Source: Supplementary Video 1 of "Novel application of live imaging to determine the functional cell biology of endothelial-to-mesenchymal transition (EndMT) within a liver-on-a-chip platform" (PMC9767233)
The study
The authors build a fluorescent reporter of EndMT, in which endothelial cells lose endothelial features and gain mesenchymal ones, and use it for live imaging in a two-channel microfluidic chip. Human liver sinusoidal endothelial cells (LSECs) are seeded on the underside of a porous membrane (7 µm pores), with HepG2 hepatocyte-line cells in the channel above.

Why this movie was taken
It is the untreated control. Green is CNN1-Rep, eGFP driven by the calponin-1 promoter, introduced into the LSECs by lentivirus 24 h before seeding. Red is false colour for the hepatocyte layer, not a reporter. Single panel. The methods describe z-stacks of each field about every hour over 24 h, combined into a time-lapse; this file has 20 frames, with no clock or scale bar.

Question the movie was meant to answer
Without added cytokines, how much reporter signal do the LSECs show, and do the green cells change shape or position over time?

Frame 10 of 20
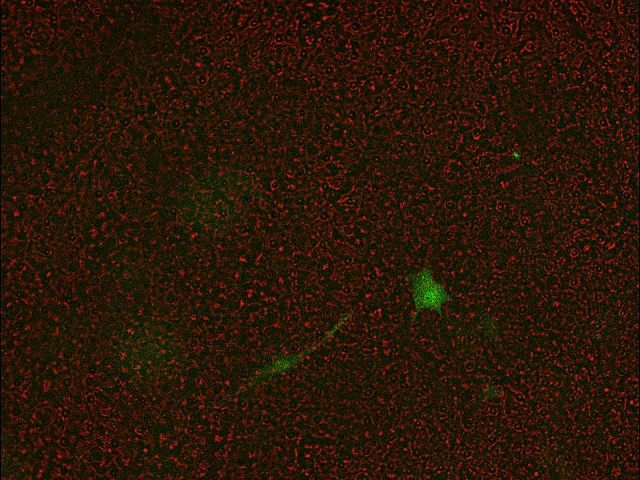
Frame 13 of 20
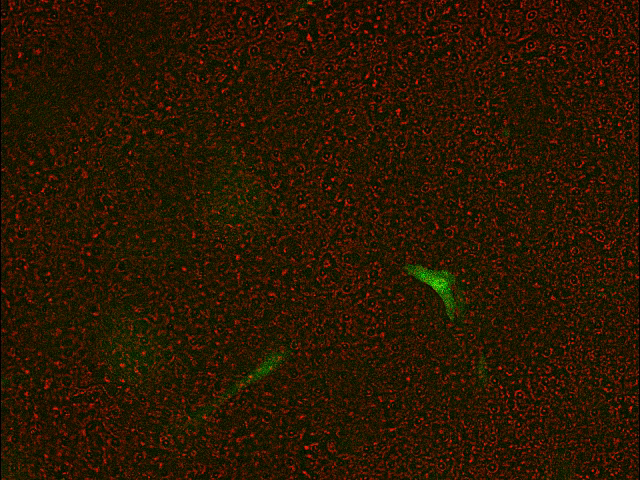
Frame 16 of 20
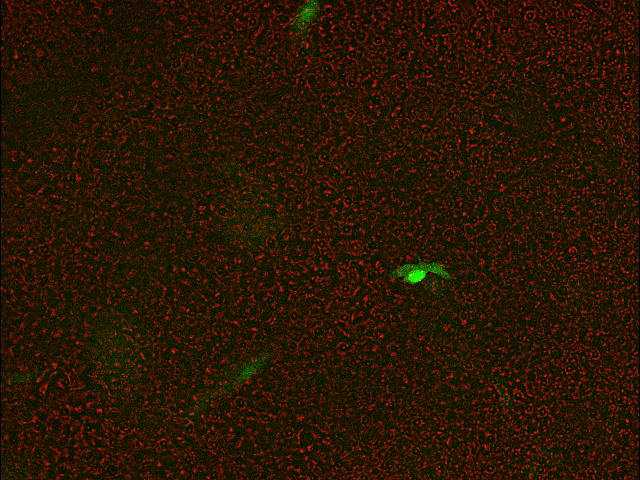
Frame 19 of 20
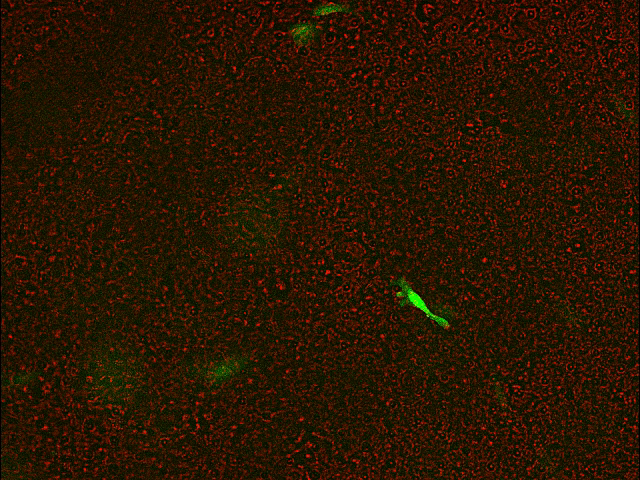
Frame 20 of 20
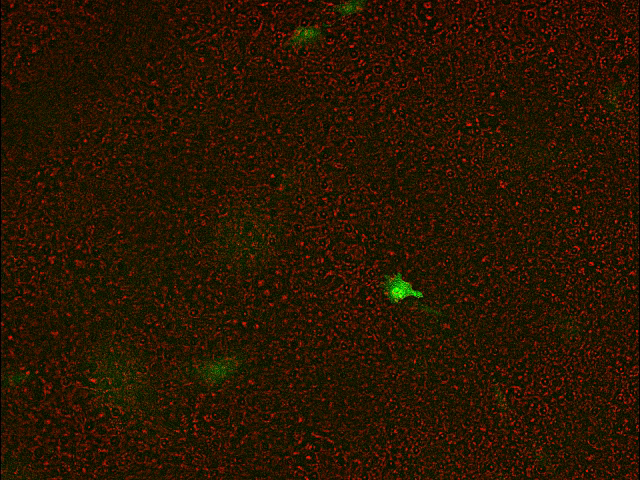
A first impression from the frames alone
Probable division of a reporter-positive LSEC, with the products separating along the mother's former long axis. Seen: an elongated cell becomes one smooth, intense oval at frame 18, then two dimmer cells by frame 19 that move farther apart by frame 20. The line joining the two products runs close to the long axis the cell had at frame 17. Established: many cells orient division along their interphase long axis. Inference: this agreement strengthens division over chance arrival of a second cell. It would mean that calponin-1 promoter activity does not exclude proliferation, although contractile differentiation is often thought to oppose it, and that positive cells can increase by inheritance.

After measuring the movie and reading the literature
A calponin-reporter liver endothelial cell probably divides
In the untreated liver chip one cell glowing with a calponin-1 reporter rounds up for a single frame and is replaced by two dimmer cells, and one cell in the cytokine-treated chip does the same, so cells carrying this marker can probably still divide.

First, what is missing or went against the claim. No nucleus is labelled, frames are about an hour apart, and nothing above the top edge can be traced. The faint strand between the products at frame 20 beat distant background but not the halo beside other green cells, where 57% of 1603 placements were as bright. It is no longer counted as a bridge.

What is seen: one green cell in the untreated movie, cut by the upper edge and elongated at frame 17, is one smooth saturated oval at frame 18 and two dimmer bodies at frame 19. Their centres are 34 px apart, then 53 px. They split the signal 46:54, and their sum (33.6k) does not exceed the elongated mother (34.8k, partly cut). Drift is under 1 px.

The likeliest cause is division (about 0.88), inferred from shape. The main rival is a second cell arriving from the nearby edge. One clear event in the treated movie, away from the edge, argues against it: an elongated cell (142 deg), an oval (143 deg), then two bodies on a line at about 149 deg, later 54 px apart. A screen for one-frame bright compaction in the two movies found 5 objects: 2 clear splits, 1 faint possible split, 1 that stayed single, and 1 unscorable at an edge. The central cell also compacts without splitting. Compaction alone is therefore not proof, and no division rate follows.

The orientation claim is weaker than the reader thought. The product line is 17 then 26 deg from the frame-17 axis of a cut cell, and 3-6 deg from the frame-18 oval, which may already be anaphase. Two cases give p of about 0.08. Alignment with the late rounding axis is already described. Summed light is no mass balance, since rounding raised it 1.6- to 2.3-fold.

Meaning: one untreated and one treated cell holding GFP from a calponin-1 promoter probably divide, and their products keep GFP. Promoter activity during the cycle is untested, because GFP persists and basal signal exists in untreated endothelial cells. No contractile protein was measured in this cell. The paper counts positive cells and plots migration without mentioning division. Mesenchymal activation alongside endothelial proliferation is already reported, nearest in infarcted heart. What remains is a caution that positive-cell counts may mix conversion with inheritance, to be tested with nuclear labels, minute-scale frames and lineage counts of positive and negative cells.

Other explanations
(1) A second positive cell arrives at the top edge between frames 18 and 19 while the first respreads: about 0.08. FOR: the mother is about 16 px from the edge, the upper product is near it, frames are about hourly, and the strand that would have joined the two fails its halo control. AGAINST: the lower body moved about 16 px down as the other appeared, near-equal signal, sum not above the mother, and a twin event away from the edge.
(2) Rounding without division, or two overlapping cells compacting then parting: about 0.03. FOR: the central cell compacts to a bright core in frames 16-17 and stays one cell; a treated-movie object compacts at frame 2 and stays single. AGAINST: the central cell stays ragged (solidity about 0.76, total 76k to 87k); the upper cell becomes a smooth oval and then two bodies.
(3) Death or detachment: about 0.01. AGAINST: an apparently dying treated cell rounds with fragments and stays a small bright ball; both products here respread.
(4) Drift, splice or scaling artefact: below 0.01.

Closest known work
Nearest opened: PMC7846794. After heart infarction, endothelial cells occupy a state enriched for mesenchymal and cell-cycle genes, and TGFb inhibition reduced endothelial clonal expansion. Same: mesenchymal activation and proliferation coexist. Differs: mouse heart, transcripts and clones, no CNN1 reporter or filmed division.
PMC13419571 (opened; preprint): cycling Mki67+ lung endothelial cells carry EndMT transcripts under TGFb1; no filmed division in the passages read.
PMC12193269 (opened): HeLa and 3T3 cells mostly divide along the interphase long axis, but the last axis before full rounding predicts better; covers the orientation claim.
PMC7521479, PMC4910015 (not opened; abstracts): spindles follow interphase axis or adhesion geometry.
PMC10285543 (opened): calponin 2 degradation in cytokinesis; different isoform.
PMC8285099 (keyword search of text, no match; abstract): partial EndMT of LSECs.
What is left as new: only direct footage of one CNN1-reporter LSEC probably dividing untreated and one with cytokines; none found in print in these searches.

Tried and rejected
Strand as intercellular bridge: passed against distant background but failed beside other cells; dropped. Signal conservation: rounding raises the sum 1.6x (main) and 2.3x (twin), and frame 18 is clipped. Orientation: frame-17 mismatch 17-26 deg on a cut cell; n = 2, p about 0.08. Bright compaction as a mitotic sign by itself: rejected by the central cell and the treated frame-2 object. Fixed-box sums with distant background: unstable from shading. Red channel: only pore/brightfield texture. First compact-object list was too loose; the tighter screen gave 5 objects: 2 clear splits, 1 possible, 1 single, 1 unscorable. That screen also lost the twin's products at its threshold; they are measured in a check.

